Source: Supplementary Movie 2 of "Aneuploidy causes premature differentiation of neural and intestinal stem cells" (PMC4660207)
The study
The authors use Drosophila mutants to ask what an abnormal chromosome number does to neural stem cells (neuroblasts) and other tissues. One tool is overexpression of the centriole kinase Sak (Plk4), known from earlier work to cause extra centrosomes, alone or without the checkpoint protein Mad2.

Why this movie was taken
It shows the SakOE condition alone, for comparison with wild type and with SakOE,mad2. A central-brain neuroblast in a cultured third-instar larval brain was filmed by spinning disc microscopy. Histone 2B-RFP (red) marks chromosomes; alpha-tubulin-GFP (green) marks microtubules and the spindle. Large panel: merge; two small panels below: single channels in grey. Their printed labels seem swapped: the one marked histone-RFP matches the green signal, the one marked tubulin-GFP the red. Stacks were taken every 30 or 60 s (which one is not stated for this movie). The clock, probably min:s, reads 22:00 in the last frame; none is visible in the first. No scale bar.

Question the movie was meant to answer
How does a neuroblast overexpressing Sak, with the checkpoint gene intact, go through mitosis?

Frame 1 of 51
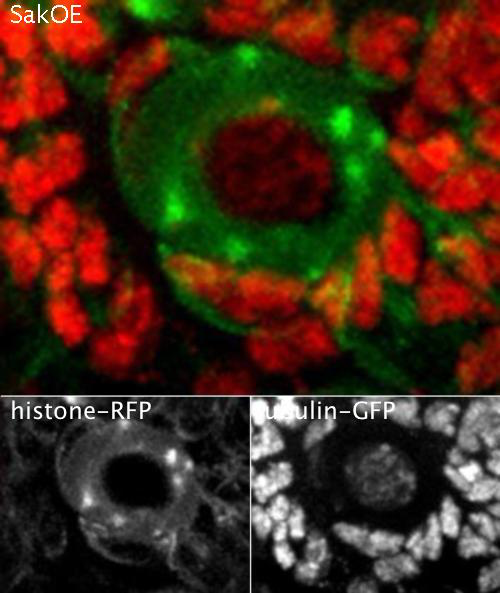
The large cell is a neuroblast, a neural stem cell that divides asymmetrically to renew itself and bud off a small ganglion mother cell; the small cells packed around it, with compact, histone-rich nuclei, are probably mostly its progeny and those of its neighbours. A normal neuroblast enters mitosis with two centrosomes, which build a bipolar spindle along the cell's polarity axis. Mad2, part of the spindle checkpoint, delays anaphase until kinetochores are attached to microtubules. Sak drives centriole duplication, so its excess should supply surplus microtubule-organising centres. The test is whether the cell, with its checkpoint intact, can gather these into two poles or will pull its chromosomes several ways.

The neuroblast has not yet built a spindle. Tubulin is excluded from the round nucleus, so the nuclear envelope is still a working barrier, and histone-RFP is faint and mottled without distinct chromosomes, which fits late interphase or early prophase. At least six tubulin foci of unequal brightness are scattered through the cytoplasm on several sides of the nucleus. They are most likely extra centrosomes already nucleating microtubules, the brighter ones perhaps more active or made of several close together, though without a centriole marker acentriolar asters cannot be excluded.

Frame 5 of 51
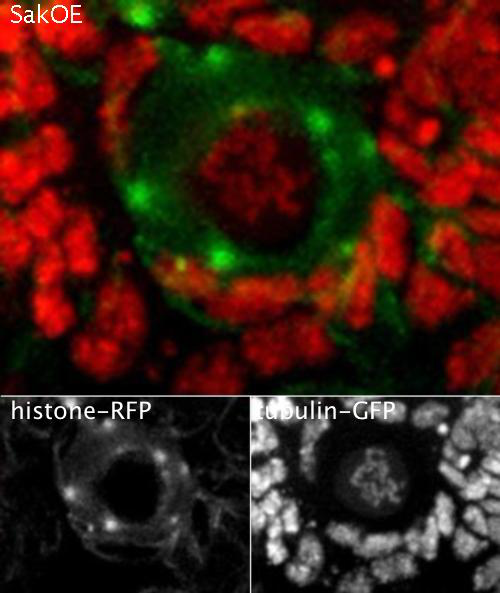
The neuroblast has entered prophase and is packing its chromosomes inside a still closed nucleus. Its mottled chromatin has resolved into distinct thick threads, most clearly over the last two frames, presumably through condensin acting downstream of rising Cdk1 activity. Tubulin still stays out of the nucleus, and a faint histone haze fills the space around the threads, probably unincorporated histone held in by the envelope. Spindle microtubules therefore cannot yet reach the kinetochores.

The microtubule-organising centres have not gathered into two. Strong tubulin foci remain on several sides of the nucleus, one of them now close to the cell cortex. The focus beneath the nucleus has strengthened, which fits mitotic maturation, when Polo and Aurora A normally help centrosomes recruit γ-tubulin. A weaker focus beside the brightest one has faded, so the centres seem unequal in activity, although movement out of the focal plane could also explain this. The cell is heading toward envelope breakdown with more than two potential poles.

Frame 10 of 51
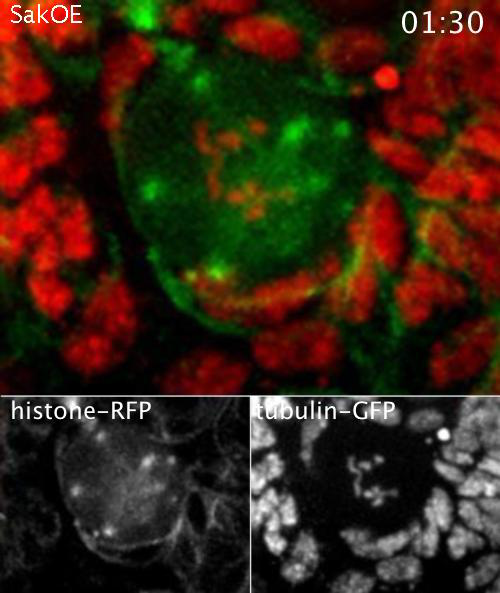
The neuroblast has broken down its nuclear envelope and begun prometaphase with its microtubule-organising centres still dispersed. Tubulin first seeped into a shrinking nuclear space, then filled it by 00:00, while the histone haze vanished. That supports the earlier reading of soluble histone held in by the envelope. The clock apparently counts from this breakdown and advances 30 s per frame, which settles the sampling rate.

Over the next 90 s the condensed chromosomes open into a C-shaped arc as tubulin builds up most strongly beside them, on the side with the bright focus and its weaker neighbours. Microtubules from these centres are probably growing in and starting to capture or push chromosomes, with chromatin-driven assembly perhaps contributing; kinetochore attachment is not resolved. Foci persist on the opposite side and at the lower edge, but seem dimmer, so the array is lopsided and multipolar rather than bipolar. No metaphase plate has formed, and checkpoint signalling should still be on.

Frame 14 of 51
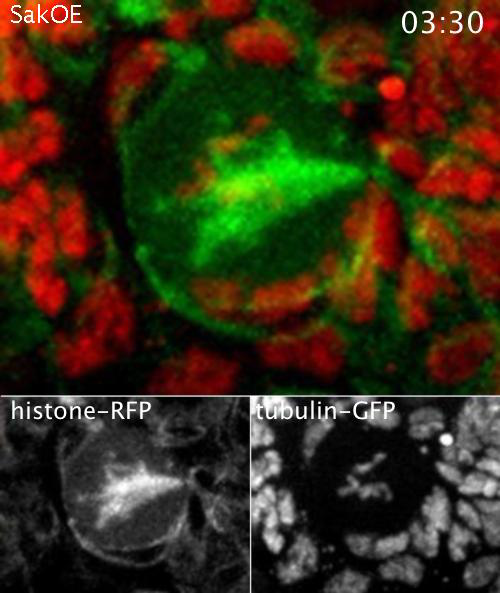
The neuroblast is now building its spindle, and the microtubule-organising centres contribute unequally. Over two minutes, tubulin condenses from a diffuse cloud into a dense array with two dominant ends. One tapers sharply to the cortex beside the neighbouring small cells, and the other runs to the focus at the cell's lower edge. The once brightest focus becomes a short side projection, so the array still has at least three arms. The sharpest pole instead grew out near a weak focus, so early brightness did not predict dominance, contrary to what I implied.

Other foci dim, including the one across the cell, perhaps by losing microtubules or leaving the focal plane. In other work, Drosophila cells with extra centrosomes can inactivate some of them (PMC5748979), and the minus-end-directed kinesin HSET, a relative of fly Ncd, helps to cluster surplus centrosomes (PMC10413984); clustering is not yet clear here.

The chromosome arc has split into one group embedded in the array and another along its flank. With no plate formed, Mad2-dependent signalling is probably still restraining anaphase.

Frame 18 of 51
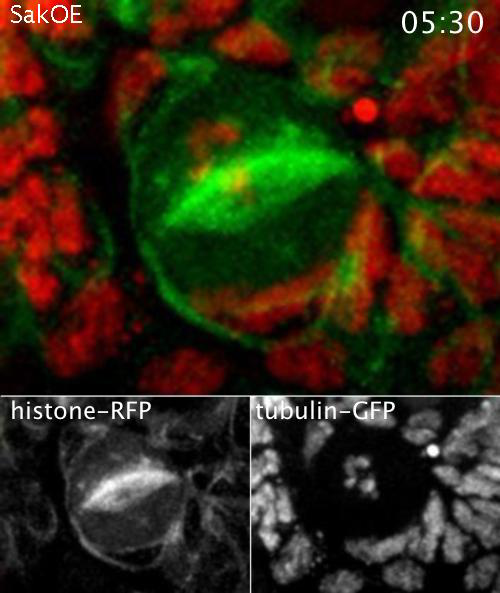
The neuroblast is turning its multipolar array into a nearly bipolar spindle. The pole near the neighbouring small cells stays put, while the opposite end swings up toward the far cortex, and between 04:30 and 05:00 its broad, splayed microtubule bundles draw into a point. Minus-end-directed motors such as Ncd and dynein probably gather these bundles, and possibly more than one centrosome with them; this is the first visible sign of pole focusing, though centrosome clustering itself remains unproven without a centriole marker. The side projection persists as a short stub, and faint foci remain in the cytoplasm, so surplus centres are weak rather than all gone.

The chromosomes have gathered into a short, irregular column across the spindle, which suggests congression. Several still lie outside its dense body, on the same flank as the stub, perhaps poorly attached or held by microtubules from a minor pole. Sister chromatids have not visibly separated, consistent with continued checkpoint restraint, though 05:30 alone does not show a delay.

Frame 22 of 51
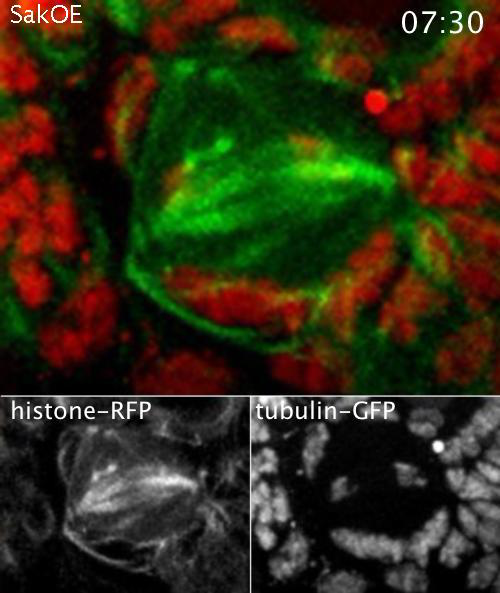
The neuroblast has entered anaphase and is dividing its chromosomes between two poles. At 06:00 they are still one irregular column; by 06:30 the chromatin is drawn out along the spindle axis, and by 07:00 two groups have parted and continue toward opposite ends, with no obvious third group or lagging chromatin in this view. Checkpoint inhibition has presumably been lifted, letting APC/C activate separase to cleave cohesin. At about 6.5 min after envelope breakdown, this suggests no prolonged arrest. The flank chromosomes appear to join this separation, which weakens my suggestion that they were poorly attached.

The spindle lengthens and its midzone thins, consistent with kinetochore fibres shortening while antiparallel microtubules slide apart. The poles remain unequal: the one beside the small cells is sharp, but the opposite end, which I described as focusing, has splayed again. A bright focus now lies beside its chromosomes, with others near the cortex, so surplus centres probably persist without dictating a third direction of segregation.

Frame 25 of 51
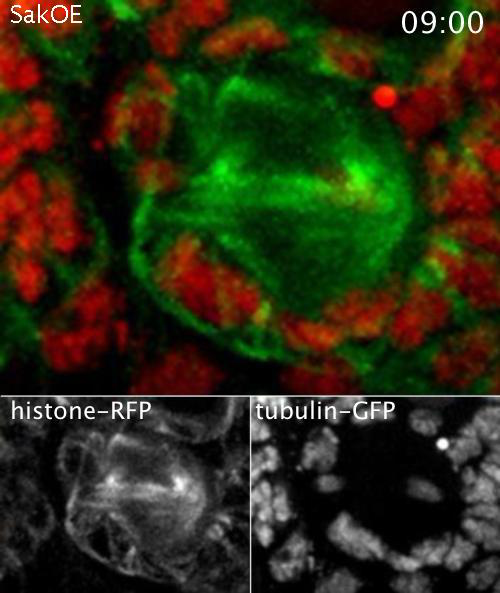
The neuroblast is moving from late anaphase toward telophase, with its chromosomes still going only two ways. The two compact histone masses part more slowly than at anaphase onset, with no third mass or chromatin bridge visible. The mass toward the neighbouring small cells has almost stopped, so most of the remaining separation comes from the other mass as it approaches the far cortex.

The spindle is being remodelled. Its splayed bundles thin at 08:30, and by 09:00 a continuous band joins the two ends, probably antiparallel microtubules of the central spindle after kinetochore fibres disassemble. The sharp pole dissolves as a bright focus appears beside its chromosomes and tubulin fans along the cortex, presumably astral growth as Cdk1 activity falls.

The far chromosomes have passed the extra focus, leaving it on the midzone side, so it is not acting as their pole. A second surplus focus, on the cortex to one side of the spindle, now sends a bundle along the membrane. The cortex also seems to draw inward near the far end as small cells press in, perhaps an early, off-centre furrow that would make the far daughter smaller; closure is not visible.

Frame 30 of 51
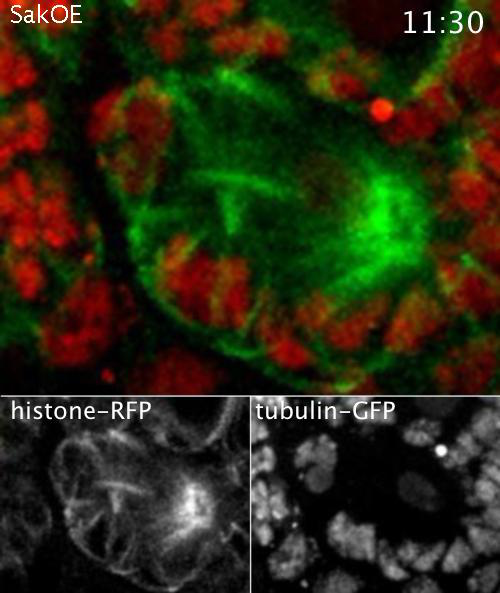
The neuroblast is leaving mitosis and rebuilding one nucleus at each end of the division. The chromatin near the former sharp pole swells from a compact mass into a round, faint nucleus, and from 10:30 tubulin is increasingly kept out of it. This fits chromosome decondensation and nuclear envelope reassembly as Cdk1 substrates are dephosphorylated. The far chromatin also rounds up, but stays smaller and brighter among the small cells, as expected of a ganglion mother cell. No third nucleus or micronucleus is visible.

The central spindle narrows to a thin bar as it draws back from the larger nucleus, probably through microtubule loss and compaction by the cytokinetic furrow. The bright focus near its far end does not stay in place. It lies across the bar at 10:30, and by 11:30 a bundle extends from the bar on the other flank, as the stem of a T. A companion wild-type cell shows only a plain bar at this stage, so the focus is more likely a surplus centre drawing microtubules with it than compacting midzone, although a focal shift could contribute. Abscission is not resolved.

In the large daughter, tubulin spreads into a broad, uneven array between nucleus and cortex, probably nucleated by retained centrosomes. The wild-type cell forms a similarly broad array, so its breadth alone does not show that several centres share the pole.

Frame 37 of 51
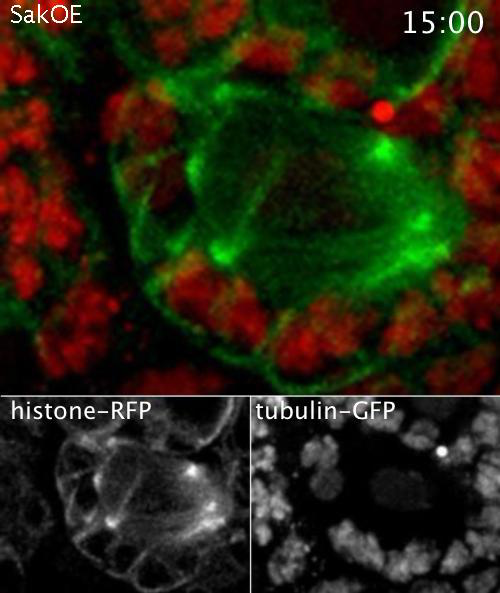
The neuroblast is returning to interphase, and the microtubule-organising centres gathered at its former pole are coming apart. The broad array resolves into foci from about 12:30; by 14:00 one sits well apart along the cortex, with at least two others beside the remaining bundles. This supports several centrosomes having shared one pole, probably losing cohesion as mitotic pole-focusing forces fade, though fragmentation of one centre remains possible. In a companion wild-type cell the same array instead draws together into a single aster.

The large nucleus swells, fades and moves toward the cell centre, fitting decondensation and nuclear import, with microtubules perhaps pushing it. The ganglion mother cell nucleus stays small and round, and by 15:00 tubulin outlines a boundary between the daughters, so ingression looks complete; abscission is unresolved.

The T's crossbar thins away by 13:00, as expected of a dismantling central spindle. Its stem instead lengthens, and its free end strengthens into a compact focus beside the small cells near the new boundary by 14:30, as expected of a surplus centre with its own microtubules. A smaller focus stays on the cortex on the opposite side of the cell, so the neuroblast keeps organising centres in several places.

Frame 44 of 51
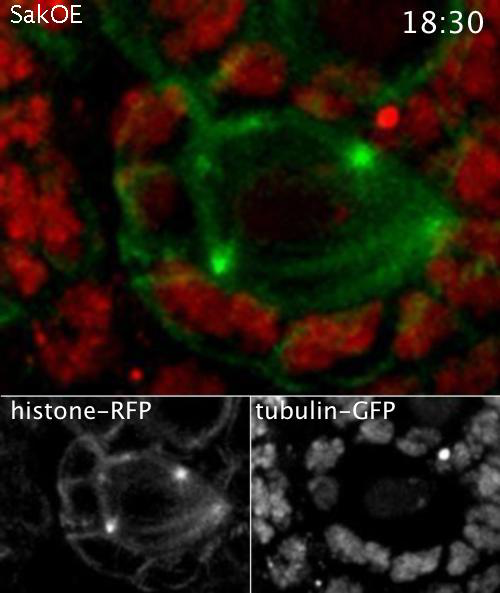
The neuroblast has settled into interphase with its microtubule-organising centres still dispersed, so their gathering into two poles was temporary. Between 15:00 and 18:30 one compact tubulin focus stays strong along the cortex and another beside the ganglion mother cell; a smaller cortical focus persists at the opposite corner of the daughter boundary. At the former pole, the two or more centres become one main focus by about 17:00, with thin microtubules curving past the nucleus, perhaps because they merged or one left the focal plane. This focus dims and recovers along with the whole cytoplasm, so its fluctuations do not show a loss of pericentriolar material.

The stem running from the focus beside the ganglion mother cell tilts toward the nucleus and fades by 17:00, while the focus persists. From 16:00 a separate strand links that focus, along the daughter boundary, to a small bright spot that appeared there at 15:00 and weakens by 18:00. The spot is probably the midbody, though a centrosome cannot be excluded. In wild-type neuroblasts only one centrosome stays active through interphase (PMC7433902); here at least three foci do.

The nucleus still excludes tubulin and its histone signal stays faint, apart from a small spot at its edge that is probably compact heterochromatin. No micronucleus is evident, which fits the two-way segregation seen earlier, though correct chromosome number cannot be read from this.

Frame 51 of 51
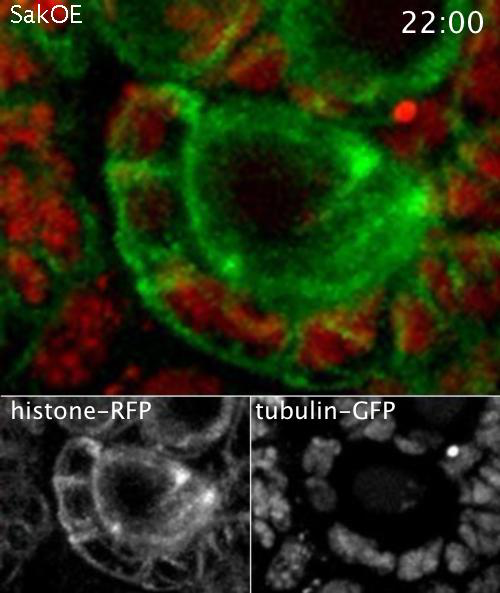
The neuroblast remains in interphase, and its microtubule-organising centres stay separate. The focus along the cortex remains strong and broadens, and the one at the former pole stays bright, with thick bundles fanning beneath the nucleus from 19:00. The focus beside the ganglion mother cell weakens to a faint, irregular spot at about 20:30, but is partly restored as a compact spot by 22:00. The cytoplasm and a neighbouring large cell both brighten over this interval, so display scaling or focus explains much of the overall rise, and neither strong focus gains relative to its surroundings. The brief loss of the third cannot be due to scaling; movement out of the focal plane or fluctuating nucleation fits better than inactivation. Tubulin also forms a smooth rim along the boundary with the ganglion mother cell.

The nucleus stays intact, with faint chromatin, small edge spots and no visible micronucleus. In this cell, then, surplus centres formed a transient multipolar array but yielded a two-way division without obvious delay, probably through clustering and unequal activity. Whether Mad2 was needed cannot be read from this cell alone.

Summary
A neuroblast renews itself by dividing asymmetrically, normally with two centrosomes organising a bipolar spindle. This Sak-overexpressing cell began with at least six tubulin foci, probably surplus centrosomes, around an intact nucleus. Its chromosomes condensed before the nuclear envelope broke down at 00:00. Microtubules then grew from several sites, and by 03:30 they formed an array with at least three arms and chromosomes both inside it and along its flank. From 03:30 to 05:30 one end swung toward the far cortex and narrowed as chromosomes gathered into an irregular column, probably through motor-driven focusing and weakening of minor centres. Chromatin drew apart at 06:30 and was in two groups by 07:00, though one pole splayed again and extra foci remained. One of these stayed beside the midzone, crossed the central spindle and ended in the neuroblast next to the ganglion mother cell. From about 10:30 the larger nucleus increasingly excluded tubulin, and from 12:30 the centres at the neuroblast pole came apart. By 15:00 a boundary separated a large neuroblast from a small ganglion mother cell. At least three organising centres were still visible in the neuroblast at 22:00, although one faded briefly.

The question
With Mad2 present, this neuroblast passed through a transient multipolar state (frame 14, 03:30), became nearly bipolar (frame 18, 05:30) and segregated its chromatin two ways (frames 20 to 25). It reformed two visible nuclei of unequal size (frames 30 to 51), with no lagging mass, bridge or micronucleus seen. Anaphase began about 6.5 min after envelope breakdown. In the companion wild-type movie chromosomes part about 8 min after its clock starts, and wild-type neuroblasts are reported to exit mitosis at about 6 to 7 min (PMC4660220), so this cell shows no delay. The movie answers clearly for gross division, but only partly overall. It is one cell, without a centriole marker or chromosome counts, so clustering is inferred and a single-chromosome error could be missed. In the companion SakOE,mad2 movies one cell pulls its chromatin three ways by 06:30 and another divides in two with lagging chromosomes near 08:00. That fits a protective role for Mad2, but single cells cannot establish it.

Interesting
First, at least three separate organising centres stay active in the interphase neuroblast (frames 37 to 51), whereas the companion wild-type cell draws its array into one strong aster, as known for wild type (PMC7433902). Sak excess may override the normal centrosome asymmetry. Confidence is fairly high for the foci, moderate for their being centrosomes. Imaging Asterless with Centrobin and PLP, and following the next division, would test this.

Second, the sharpest pole grew near an initially weak focus, while the brightest became a side projection. Position, or capture by the cortex, may matter more than early nucleation. Confidence is moderate, since foci change depth. Tracking centrioles in 3D and ablating single centres would test it.

Third, the opposite spindle end swung toward the far cortex before anaphase, and the small daughter formed on that side. Cortical polarity may still orient a spindle with surplus centres. Confidence is low, as no polarity marker or earlier division was seen, and small cells lie around most of the neuroblast, so they do not reveal its previous division axis. Imaging aPKC and Miranda, and depleting Mud, would test it.

